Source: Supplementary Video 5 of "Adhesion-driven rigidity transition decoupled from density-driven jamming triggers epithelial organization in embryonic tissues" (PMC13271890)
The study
The authors work on early zebrafish embryos, in which a multilayered blastoderm of deep cells bathed in interstitial fluid sits on a yolk cell. They alter cell density and cell-cell adhesion separately and test how each affects tissue mechanics and organization.

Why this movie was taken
It is the unperturbed wild-type reference, to be compared with light-sheet movies of blastoderm explants. It is live light-sheet imaging shown as 3D projections. Magenta is α-catenin-citrine, marking cell membranes; green is dextran-647 injected into the interstitial fluid. There are three panels. Left: the time-lapse, from about 30% to 60% epiboly, one time point every 15 min, with a printed clock running from 0 to 120 min. Middle: the 0 min time point only, rotated in space. Right: the 120 min time point only, rotated in space. Changes within the middle and right panels are therefore changes of viewing angle, not of time. Scale bars 100 µm.

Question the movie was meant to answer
How are the cells and the interstitial fluid arranged in a wild-type embryo over this period, and does the distribution of the fluid change?

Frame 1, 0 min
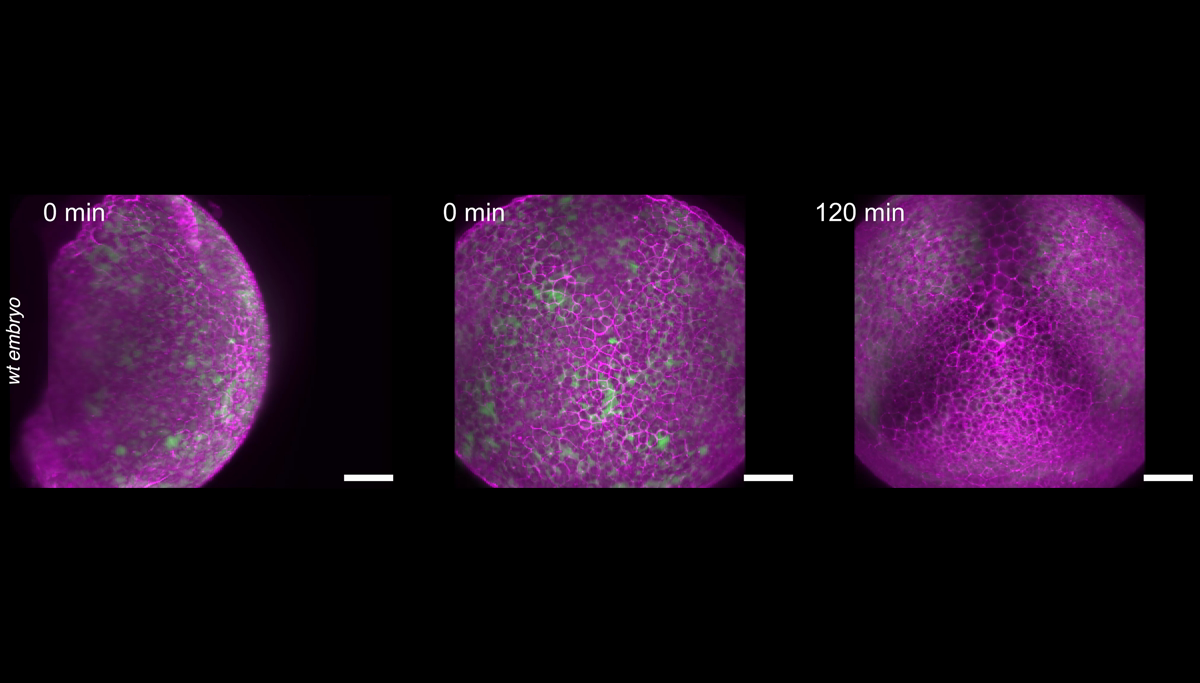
The blastoderm at about 30% epiboly is a multilayered sheet of deep cells on the yolk cell, covered by a thin epithelium, the enveloping layer (EVL). Deep cells hold one another through cadherin contacts, where α-catenin links the adhesion complex to actin, so α-catenin-citrine outlines them. Interstitial fluid fills the gaps left between contacts, and injected dextran reports where it lies. From other work, the EVL's tight junctions seal this fluid in, while deep cells intercalate radially as the blastoderm thins and spreads over the yolk (PMC3744077). How much fluid collects, and where, should depend on how tightly cells pack and adhere, the two properties the study alters separately; this embryo is the unperturbed reference.

At 0 min, dextran runs as a fine mesh around dark, unlabelled deep cells over most of the tissue. Brighter pockets interrupt the mesh, mostly tens of micrometres across; the largest in the face-on reference spans about 100 by 60 µm. The fluid is therefore shared among most gaps but pooled in places.

The 120 min reference already shows a different endpoint, and it is not simply a paler version. Dextran is low in a central region of small, crowded deep cells and higher on both flanks, where single dark cells sit apart in broad, continuous fluid. Large polygonal cells, probably EVL, cover darker strips between them. How the fluid gets from one arrangement to the other is for the time-lapse to show.

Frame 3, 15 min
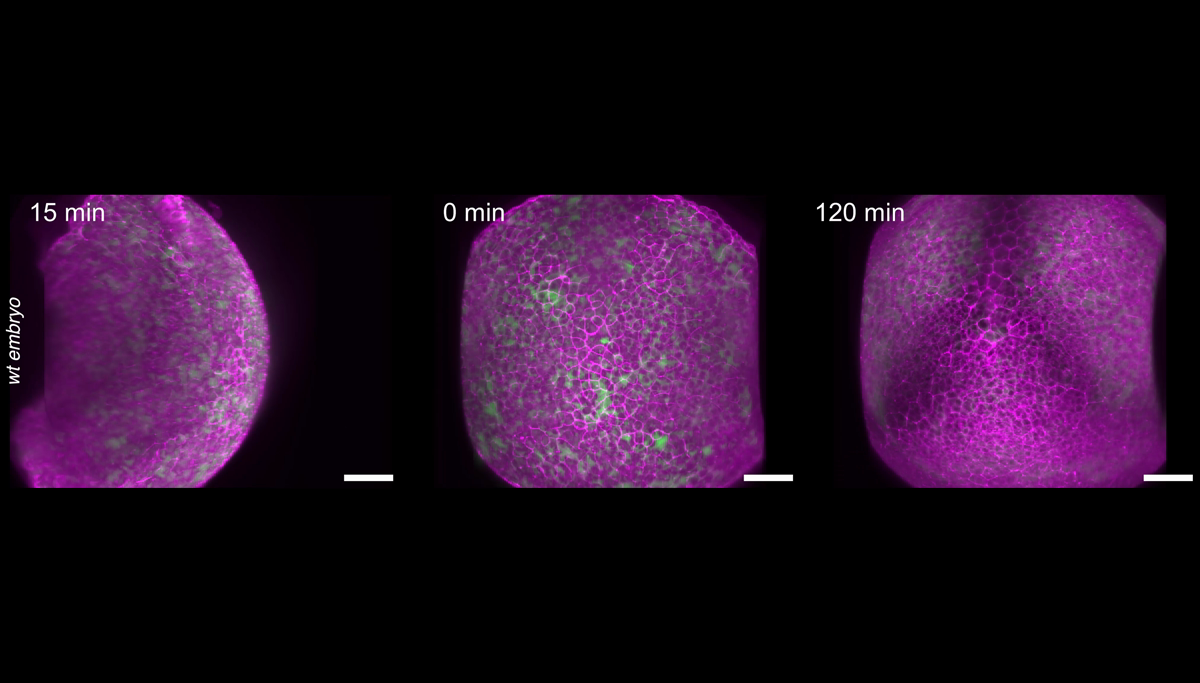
The blastoderm is spreading over the yolk while its interstitial fluid stays as pooled as before. Opposite the curved outer edge, the free tissue margin, rimmed by strong α-catenin outlines that are probably marginal EVL cells, has advanced by roughly 20 µm, while the outer edge has not moved. That is epiboly at about 1 µm per minute.

Dextran still forms bright pockets within a fine mesh, strongest toward the outer edge, and neither their contrast nor their brightness has clearly changed. Pocket positions do not match between the two time points, so the gaps are probably remodelled within 15 min rather than being fixed cavities. A likely cause is that motile deep cells change neighbours and intercalate, closing some gaps and opening others, so that fluid moves through connected spaces. Individual pockets cannot be followed at this interval, so splitting, draining or movement to another depth all remain possible.

α-Catenin still outlines closely packed cells, with no obvious break in the tissue, so the fluid rearranges while the cells remain cohesive. The two reference views have only rotated.

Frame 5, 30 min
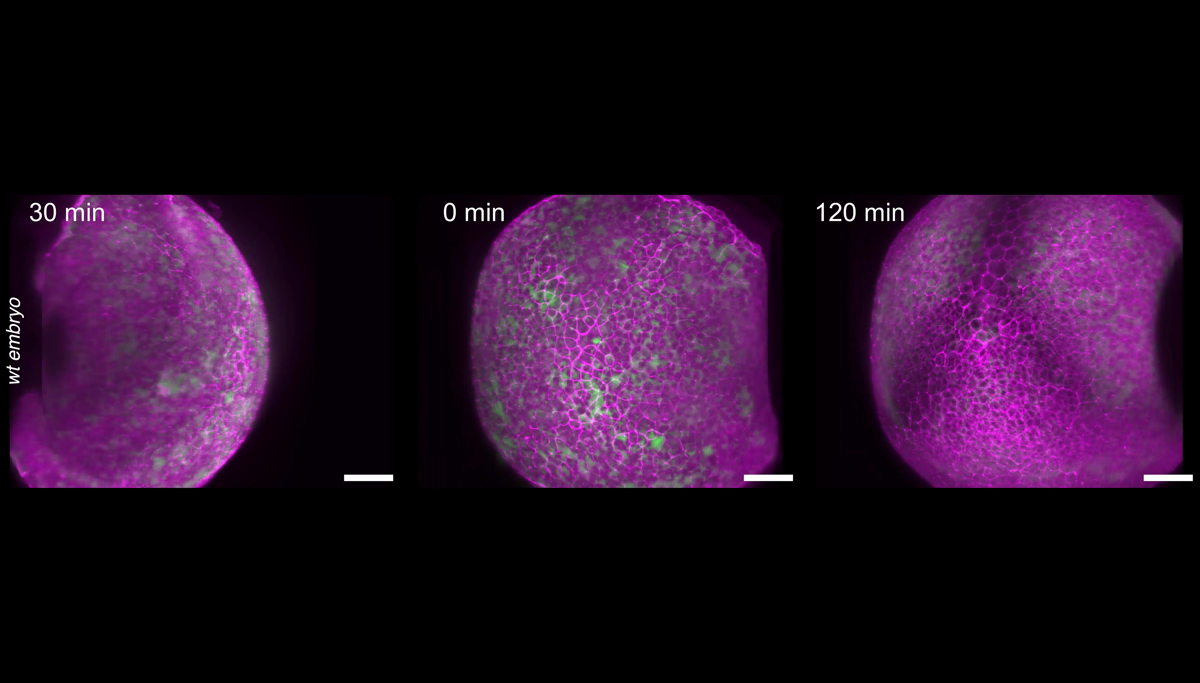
The interstitial fluid remains strongly pooled and keeps changing places. In the time-lapse, a new dextran pool about 40 by 55 µm stands out well inward from the curved outer edge, while bright pockets persist along that edge and the rest of the mesh is only slightly less patchy than at 15 min. Local pools therefore still form as others disappear, with no general dispersal yet.

Deep-cell rearrangement probably shifts fluid between connected spaces, but the new pool could also be fluid brought into view from another depth. α-Catenin is brighter at part of the same spot, so some of the brightness may come from tissue bulging toward the surface or from optics rather than from extra fluid alone.

The free tissue margin on the side opposite the outer edge has moved on again, by roughly another 10 µm, so the blastoderm continues to spread over the yolk. α-Catenin still outlines a cohesive cell layer, clearest along the outer edge, and no tear opens where fluid collects. A small dim area has begun to open near the yolk side; it may be unlabelled yolk or a limit of the imaged volume. The 0 and 120 min references have only rotated.

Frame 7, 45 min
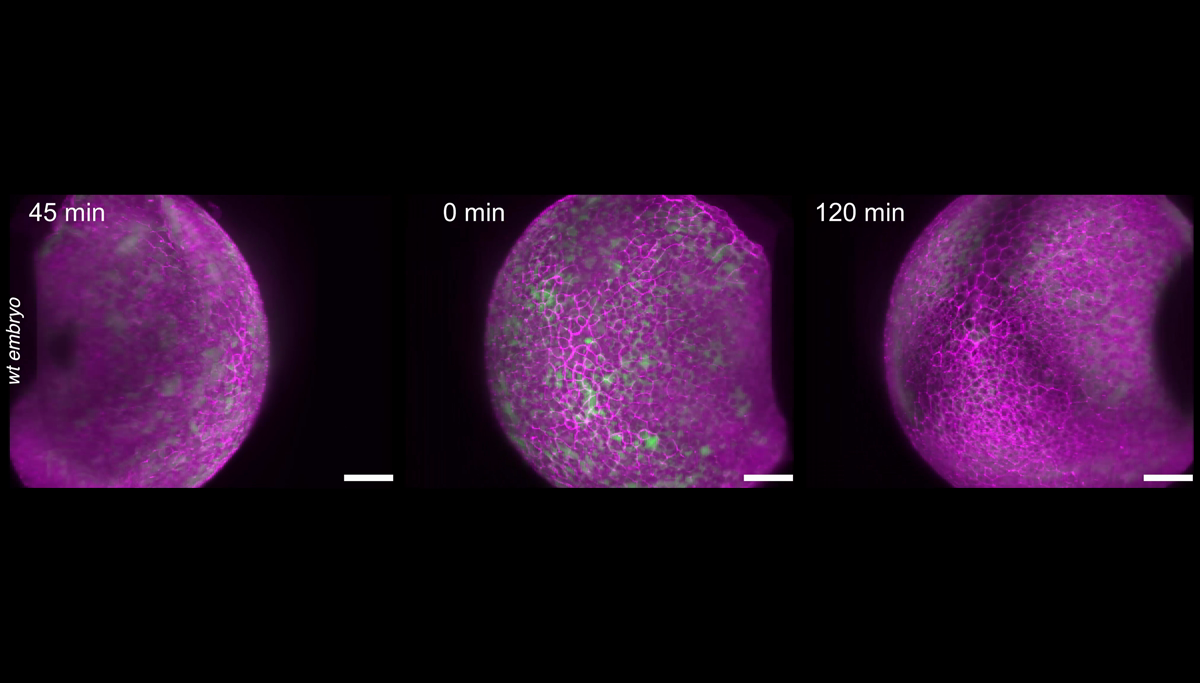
The interstitial fluid now begins to leave its brightest pools. Along the blastoderm's curved outer edge, dextran has dropped by nearly a fifth on the displayed scale and far fewer bright pockets remain, although α-catenin there is almost unchanged, so weaker illumination is not enough to explain it. Deep cells are probably closing gaps in this region, though movement of fluid to a different depth would look similar.

The pool that formed by 30 min has shrunk to about 35 µm across but stays in the same place, so at least one pool outlasts a single 15 min interval. A new soft-edged patch lies farther along the tissue, and beside it a smooth, straight-sided dextran streak without cell outlines. The streak could be a fluid sheet under the surface or a seam between fused views.

The free margin has advanced about 50 µm since 0 min, so epiboly continues at about 1 µm per minute. α-Catenin still outlines the polygonal cells near the outer edge, probably EVL, as a continuous layer and no more sharply than before. A dim area near the yolk side is still visible. The 0 and 120 min references have only rotated.

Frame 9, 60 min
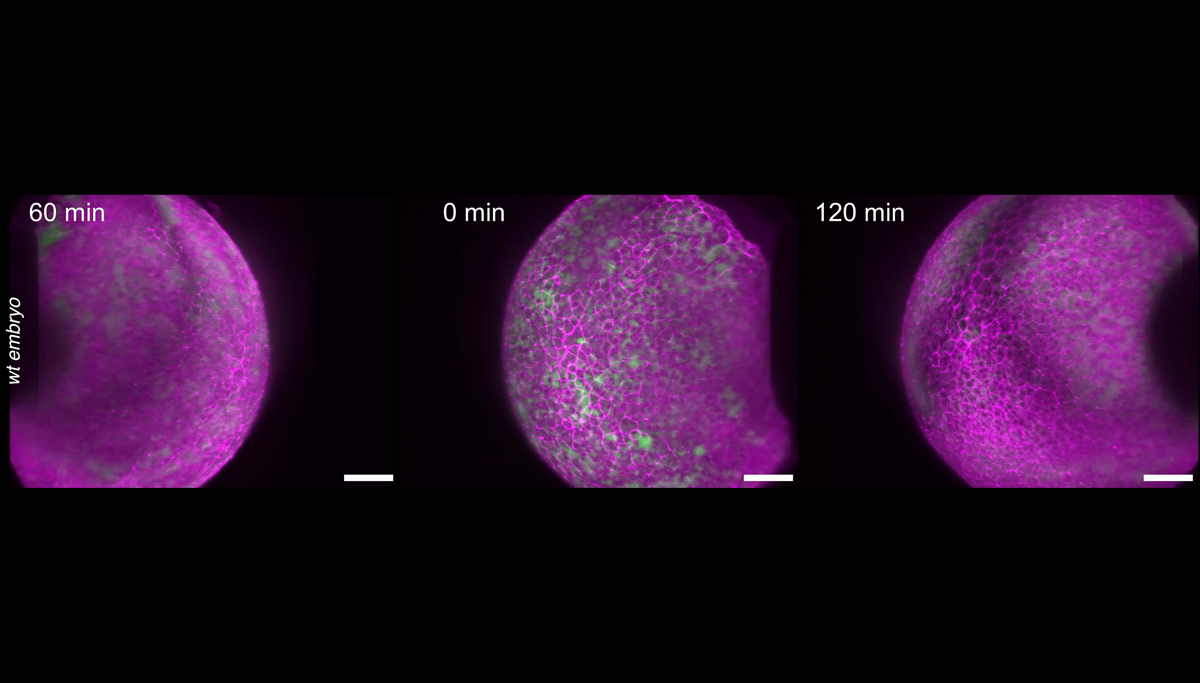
Halfway through the recording, the interstitial fluid is more evenly spread over most of the visible blastoderm, though some pooling remains. In the time-lapse, the pool that formed at 30 min is gone and the small dextran patches near the curved outer edge have mostly given way to a soft mottling. This is the largest single loss of pocket contrast so far. Deep cells are probably closing larger gaps as they rearrange. In other work, the central blastoderm briefly loses cell contacts and becomes fluid when spreading begins, then thickens again over about an hour (PMC8055543), so a return of contacts could be squeezing these pockets. α-Catenin outlines of the polygonal cells near the outer edge have softened too, however, so part of the change may be optical blur.

Two smooth accumulations stand apart from the cell-scale pattern. The straight-sided streak seen at 45 min persists, and a compact patch has brightened at the far side of the embryo, beside the margin. Neither contains clear cell outlines, so they may lie outside the deep-cell layer.

α-Catenin still marks continuous tissue. A darker band is now clearer just inward of the outer edge; it could mark a change in tissue depth or simply uneven illumination. The tissue margin can no longer be followed clearly within the imaged volume. The 0 and 120 min references have only rotated.

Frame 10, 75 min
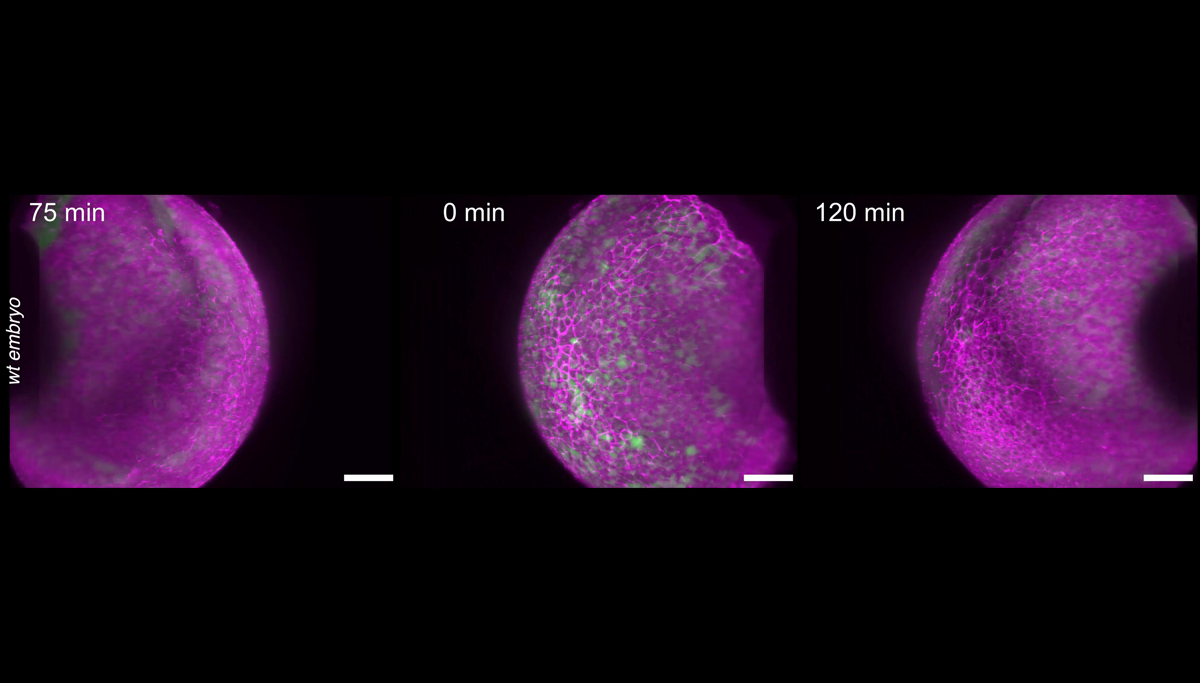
The interstitial fluid is becoming regionally divided. In the time-lapse, a dextran-poor oblique band now opens between a dextran-rich zone along the curved outer edge and a mottled, moderately bright flank nearer the yolk side. Compact pockets continue to dwindle and the zone along the outer edge is dimmer, so dispersal has gone on steadily since 45 min and was not confined to the first half hour. Deep-cell packing probably leaves only narrow gaps within the band, while wider spaces remain on either side. The projection cannot show whether total fluid volume changed.

The straight-sided streak and the smooth patch on the far side both remain, so these larger accumulations are more lasting than the small early pockets.

α-Catenin also dips along part of the band, so depth or illumination contributes there. Elsewhere its outlines remain continuous, though as soft near the outer edge as at 60 min, and weaker adhesion need not follow. A dim region at the yolk side is larger than before. The 0 and 120 min references have only rotated.

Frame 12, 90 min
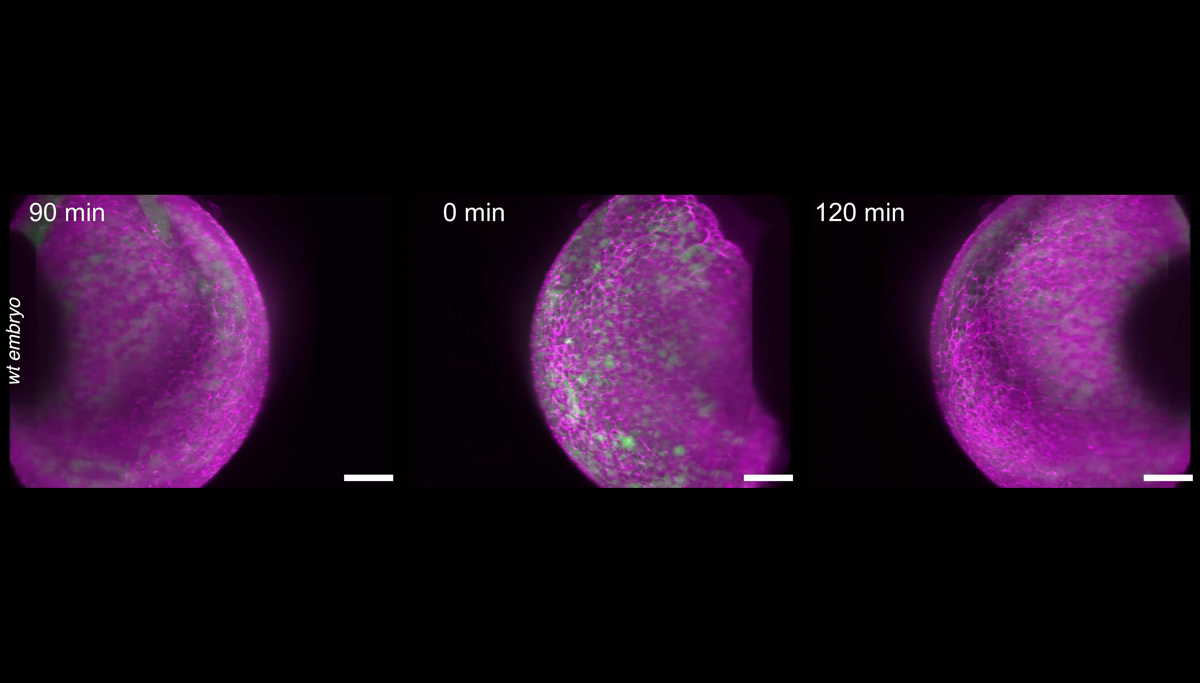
The interstitial fluid now separates more clearly into two dextran-rich zones with a fluid-poor band between them. In the time-lapse, dextran has strengthened just inside the blastoderm's curved outer edge and also along the flank, where it surrounds dark, cell-sized spots as a broad mesh. The band between them is sharper and lies roughly 40 µm closer to the outer edge than at 75 min. Small pockets like those of 0 min have not returned, so the fluid is being reorganized on a larger scale.

The flank fluid may lie deep, between the deep cells and the yolk or around internalizing cells. In other work, fluid accumulations are graded from the outside to the inside of the germ ring at the onset of gastrulation (PMC5450835), which would fit, but neither depth nor cell identity is marked here. Part of the band is also dim in α-catenin, so a change in depth or illumination may contribute.

The smooth, straight-sided streak present since 45 min has widened into a wedge. It contains no clear cell outlines and may be a fluid sheet or a seam between fused views.

α-Catenin still marks a continuous, finely outlined tissue around the brighter regions, so fluid collects there without visible loss of cohesion. The dim yolk-side region keeps enlarging. The 0 and 120 min references have only rotated.

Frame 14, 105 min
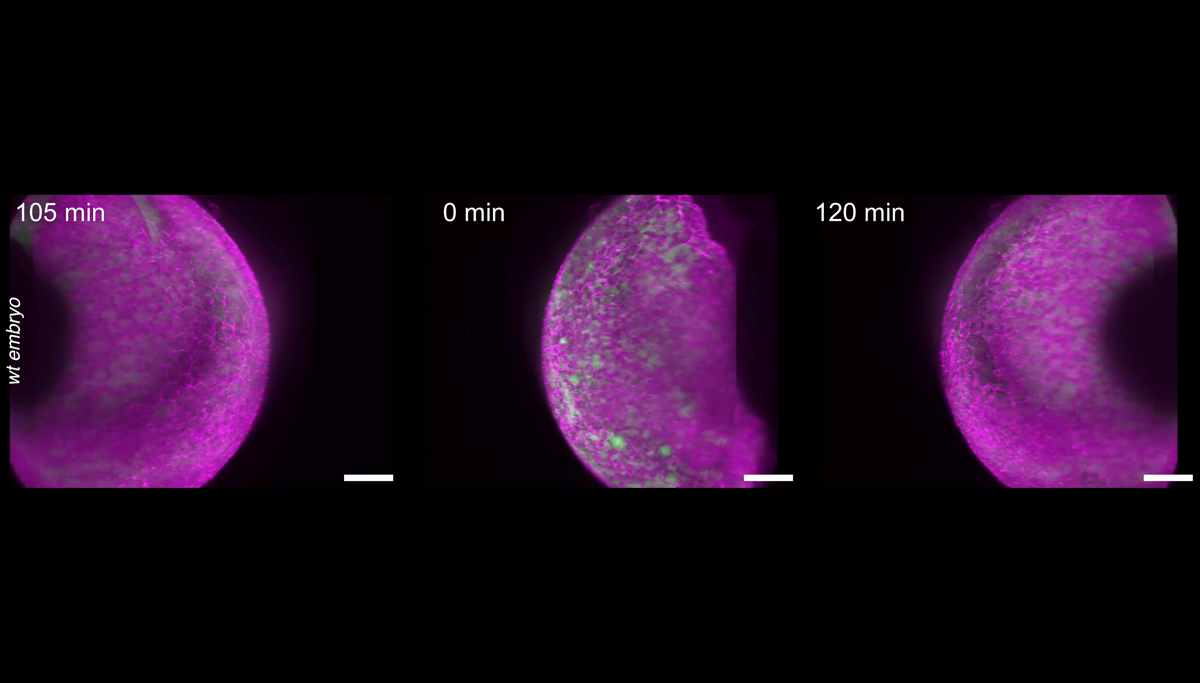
The interstitial fluid keeps its divided arrangement, with only the largest smooth accumulations shrinking. In the time-lapse, the flank still holds a broad dextran mesh around dark, cell-sized spots, almost as bright as at 90 min, and the fluid-poor band still separates it from the zone along the curved outer edge. That outer zone has dimmed modestly, and the smooth wedge has narrowed to a streak. No compact pockets like those of 0 min return. The flank fluid is therefore a more lasting feature than the wedge, and the pattern is not a uniform haze.

Deep cells may be packing tightly in the band while remaining more separated on the flank. The fluid-poor band is also dim in α-catenin, so changing depth or illumination could still explain part of it.

α-Catenin outlines continuous tissue, including a few polygonal cells over the band that are probably EVL, so contacts there stay cohesive. The dim yolk-side region has enlarged again. The 0 and 120 min references have only rotated.

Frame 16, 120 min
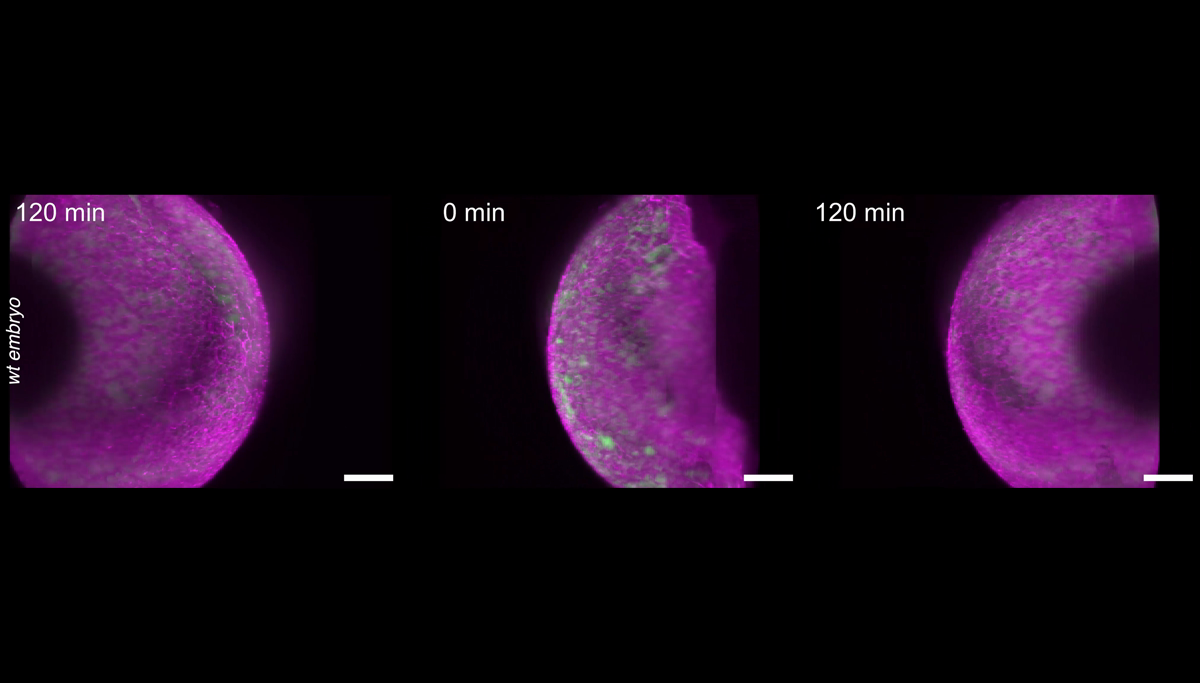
The interstitial fluid ends the recording unevenly divided between regions. In the time-lapse, the flank holds broad dextran spaces that wind around single and chained dark cells, a dextran-poor band lies between this flank and the curved outer edge, and a few small patches remain just inside that edge. The smooth streak has thinned to a sliver. The band now lies about 70 µm nearer the outer edge than at 75 min, so the fluid-rich flank has extended. α-Catenin outlines near the outer edge have sharpened again while dextran there stays weakly patchy, so blur alone did not erase the early pockets.

The rotating references have only changed angle, but together they help. Face on, dextran at 0 min is about 1.5 times as bright in the central tissue as on its flanks; at 120 min it is only about 0.6 times as bright. The flanks keep their brightness, and α-catenin remains strong among the small, crowded central cells, so neither uniform dextran fading nor simple shadow explains the change.

In this wild-type embryo, then, pockets within a fine mesh are replaced by a fluid-poor, closely packed centre and fluid-rich flanks, without visible loss of cohesion. Packing, adhesion and cell movement could drive this, but none was followed directly, and total fluid volume remains unknown.

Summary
The wild-type blastoderm works as a cohesive, multilayered tissue, with deep cells joined by adhesive contacts and interstitial fluid filling the gaps. At 0 min (about 30% epiboly), dextran forms a fine mesh around cells plus scattered pockets, the largest about 100 by 60 µm. For the first 30 min the pockets change places but stay as prominent, while the tissue margin advances over the yolk at about 1 µm per minute. A pool seen at 30 min shrinks by 45 min and is gone by 60 min. Pockets dwindle mainly between 30 and 75 min, and dextran near the curved outer edge falls by about a third overall. From 75 min a dextran-poor band separates this edge from a fluid-rich flank, and the band shifts about 70 µm toward the edge by 120 min (about 60% epiboly). α-Catenin outlines continuous tissue throughout, with no visible tear. Deep cells probably move the fluid by packing, exchanging neighbours and intercalating, as known from other work on epiboly (PMC3744077), but I could not track individual cells here.

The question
The movie answers that the distribution does change, but leaves the cause open. Fluid goes from a mesh with compact pockets to a regional pattern: a fluid-poor centre of small, crowded cells, and flanks where separate cells sit in broad, continuous fluid. Seen face on, central dextran falls from about 1.5 to 0.6 times that of the flanks, while flank brightness holds. Uniform fading or lost illumination therefore cannot explain it all. Unlike the wild-type explant in the companion movie, where dextran gathers into one large lumen, this embryo keeps its fluid between cells with no such cavity. One embryo shown in projection cannot give fluid volume, depth or three-dimensional connectivity.

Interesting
1. Fluid leaves the centre and is retained or gathered on the flanks. It may lie between deep cells and yolk or around internalizing mesendoderm; other work finds fluid graded from outside to inside in the germ ring (PMC5450835). I am fairly sure of the pattern, less of its depth or cause. Optical sections with a mesendoderm marker, and local dextran photobleaching, could test this.

2. At 120 min, the crowded central cells have bright α-catenin but little dextran, which suggests tight packing. The strips beside them, covered by large polygonal cells that are probably EVL, are dim in both labels. There the deep-cell layer may be thin, or shadow or view fusion may be responsible. My confidence is moderate for the centre and low for the strips. Cross-sections with EVL and nuclear markers would tell.

3. A rounded dim region opens on the side opposite the outer edge by about 30 min and enlarges to 120 min. It may be unlabelled yolk surrounded by the spreading blastoderm, but clipping of the imaged volume or poor light penetration is plausible, so confidence is low. A yolk-membrane marker and full-depth imaging would decide.

